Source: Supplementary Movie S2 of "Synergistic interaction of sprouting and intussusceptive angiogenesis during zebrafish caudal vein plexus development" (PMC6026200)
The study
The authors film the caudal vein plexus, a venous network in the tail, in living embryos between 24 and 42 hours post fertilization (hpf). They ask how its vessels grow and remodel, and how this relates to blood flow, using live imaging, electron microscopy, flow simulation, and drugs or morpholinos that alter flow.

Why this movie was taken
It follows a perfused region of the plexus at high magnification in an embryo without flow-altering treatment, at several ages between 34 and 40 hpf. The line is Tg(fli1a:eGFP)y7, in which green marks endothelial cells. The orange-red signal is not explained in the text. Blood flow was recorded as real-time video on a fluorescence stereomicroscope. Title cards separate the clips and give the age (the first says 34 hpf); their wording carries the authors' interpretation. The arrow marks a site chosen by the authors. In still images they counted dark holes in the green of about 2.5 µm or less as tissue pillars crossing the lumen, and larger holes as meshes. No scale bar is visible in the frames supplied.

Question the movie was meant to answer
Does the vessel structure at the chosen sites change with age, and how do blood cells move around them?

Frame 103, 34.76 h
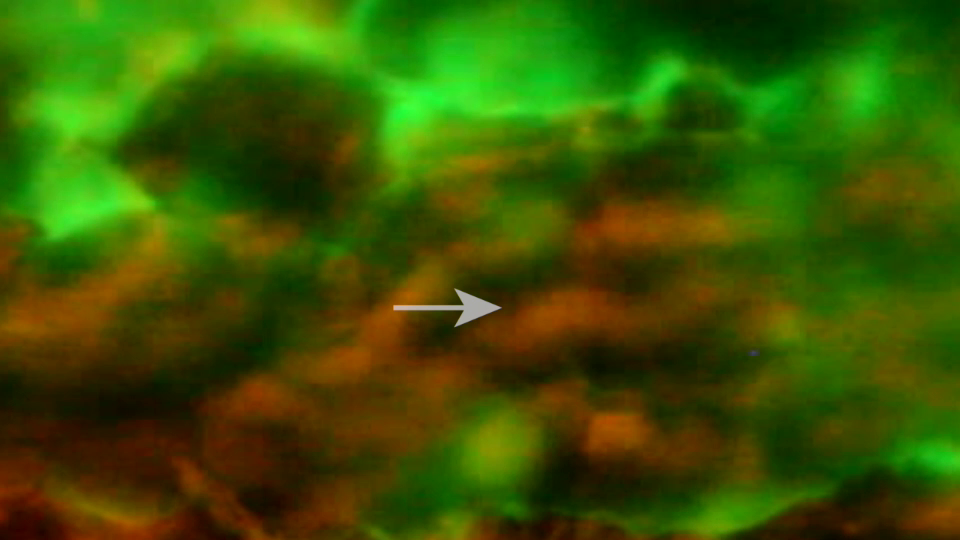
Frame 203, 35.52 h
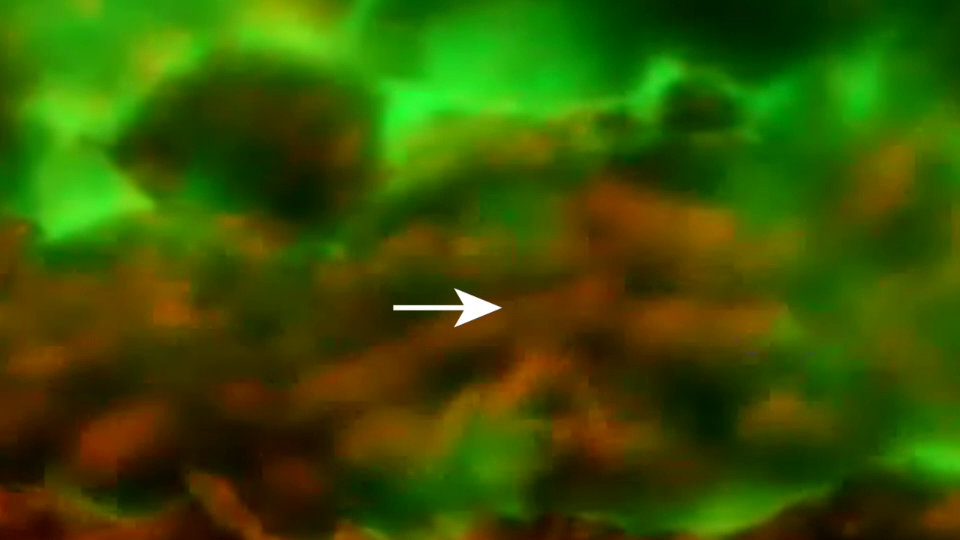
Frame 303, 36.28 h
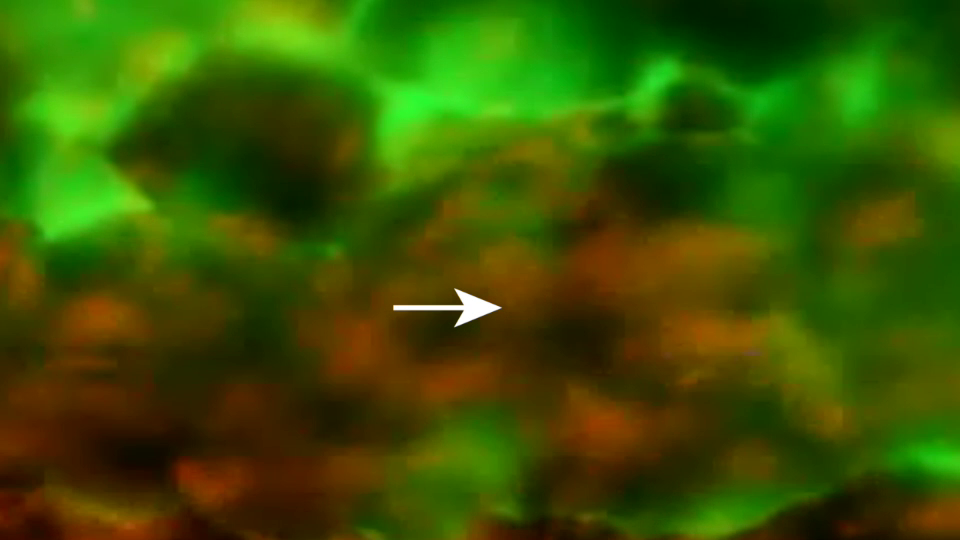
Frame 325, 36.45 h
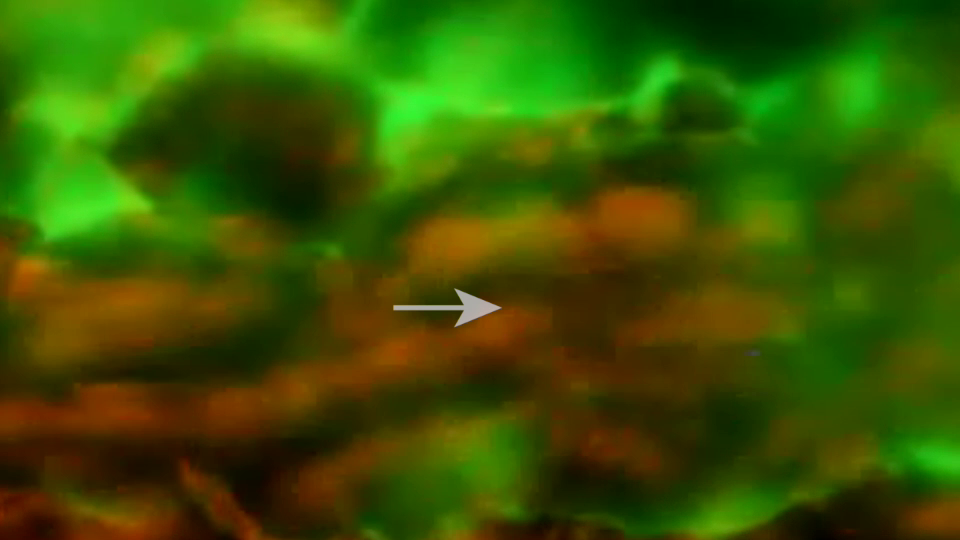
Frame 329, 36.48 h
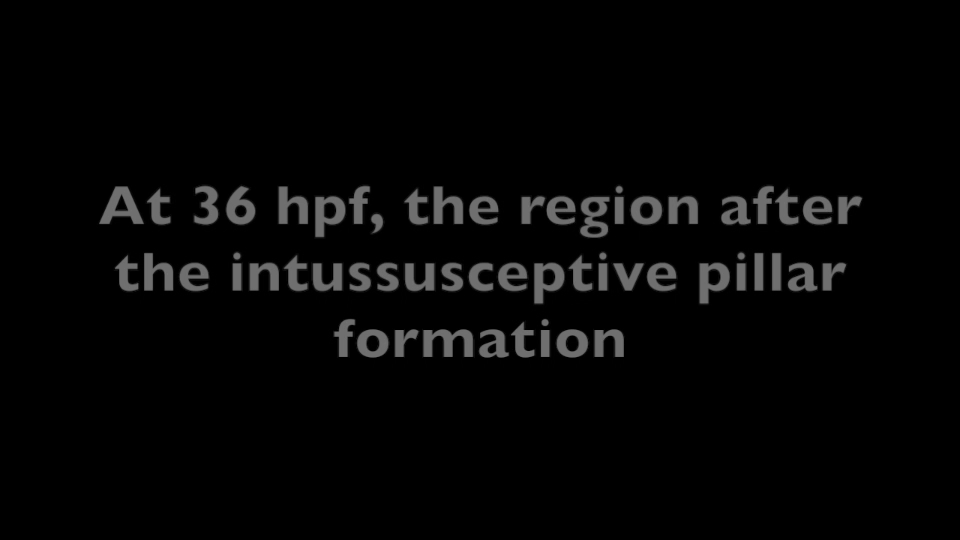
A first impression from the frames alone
The pillar-like structure may already be present at 34 hpf, as a fixed cell-poor spot away from the arrow tip. Seen: at 34 hpf a spot beyond the arrow tip, toward the outer wall, repeatedly reopens in the same place while blood-cell patches stream by. It has no sharp fli1a:eGFP rim. At 36 hpf a cupped endothelial edge lies close to the matched position, but the match is only moderate and the walls are sharper. Inference: plasma gaps should drift with the cells, so a fixed deficit suggests an out-of-focus pillar or fold, or a thin, slow part of the lumen where a pillar later forms. Either reading weakens the 34 hpf clip as a pillar-free baseline. The second would be notable, because a flow defect would come before the endothelial structure.

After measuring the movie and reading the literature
"Before" clip may already hold a pillar forerunner
In one film meant to show a clear fish tail vein before a tissue pillar appears in it, averaging the frames reveals a fixed dark spot with a faint cup-shaped green edge close to where the pillar is seen two hours later, which may be the pillar's forerunner although depth and continuity could not be tested.

What could not be tested comes first: this is one site in one embryo, filmed in a single widefield plane, with a two-hour gap between clips. Depth, continuity and repetition are untested. 

The movie is presented as before, during and after: a clear vein at 34 hpf, a pillar in it at 36, a thicker one at 38. The first reader suspected that the "before" clip already holds something, because one spot kept reopening while blood cells streamed past. 

The spot is real. The 34 hpf clip holds 108 kept frames with no repeats and negligible wall drift, so averaging blurs cells and leaves what is fixed: a dark spot about 100 px beyond and 54 px below the arrow tip, with less blood-cell signal than its surroundings (48.6 against 71.9). Beneath it is a faint green cup the reader could not see in single frames; it is present in 3 of 3 thirds, and three rim points all exceed the centre in 101 of 108 frames. Bleed-through does not explain it. 

The 36 hpf pillar has the same layout. It maps back to a median 19 px from the spot by one registration and 40 px by another, nearly always nearer the spot than the arrow tip. The paper's own 34 hpf still has a faint unlabelled arc that maps roughly onto the rim. 

Against this, the spot is not unique. Another fixed dark area in the same lumen is deeper, and 12 of 160 control positions match its rim contrast, 3 involving the arrow graphic and 9 a static green blob. The edge has about a third of the later pillar's contrast. A gap between bright, out-of-focus wall cells remains a serious rival. 

I still favour a fold or partial pillar, at about 60%. Cells cross the spot in projection, so it need not span the lumen. The more striking idea, a flow defect before any structure, is disfavoured but not excluded, because some green edge is already there. 

The source calls this vessel clear, though its own counts show pillars elsewhere by 34 hpf. The same laboratory later tracked 74 pillars and found that folds come first. What would be new here is only a caution: this one example may not have a pillar-free baseline. The 36 and 38 hpf clips are short loops, so cell behaviour there rests on few frames. A confocal depth stack from 32 hpf onward at a registered site would settle it.

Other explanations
1) Unrelated wall relief (ridge, nucleus, gap between out-of-focus bright wall cells) that happens to lie near the site (about 27%). For: other fixed dark spots and blobs, one deeper; registration spread 19-40 px. Against: ventral cup, and the arc in the still. 
2) Thin or slow open lumen with no endothelial structure, flow defect first (about 8%). For: fewer cells. Against: a green edge is there already, though it is blurred and I cannot prove it is intraluminal. 
3) Stuck cell (about 3%). For: would be fixed over a short clip. Against: dark centre with green edge; arc also in the still. 
4) Drifting plasma gap, compression or loop artefact (under 2%). Against: no repeats in the clip, 3 of 3 thirds agree.

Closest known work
Nearest: PMC10706262 (2023, same laboratory; opened, passages read): 74 pillars tracked back by confocal; the common precursor was an intraluminal fold; one example is thought to have its core present as a shadow earlier, and becomes visible in 3D at 35:00 and in a single slice at 36:00. They say pillars are by-products of sprouting, not directly tied to flow. Same: precursor before recognised pillar, same bed and age. What is left as new: only that the 2018 paper's own "clear vessel" example (one site, one embryo) may already show such a precursor; not found in the passages read. 
PMC8175082 (opened, passages read): abnormal pillars obstructing red cells in ccm2-mosaic embryos at about 2 dpf; not a normal precursor. 
PMC5054008 (search opening only; not opened): red-cell modelling in this plexus. 
PMC6026200: source, opened.

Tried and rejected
Looping: rejected for 34 hpf, found in the 36 and 38 hpf clips. Drift: at most about 0.5 px. Bleed-through as the whole rim signal: rejected. 
Uniqueness of the rim contrast: tested and came out against (12 of 160 controls). Uniqueness of the dark spot: against. Red-channel rim test: not specific (controls up to +53 at the wall). Sharpest-edge search in the lumen did not pick the site. 
Split-half correlation 0.97 is inflated by the arrow and other static features, so not used as support. Affine registration: one leave-one-out degenerate. Arrow halos in high-pass maps: masked in a check. A check gave no output, rerun as a check. Physical size not given; no scale bar in the movie.

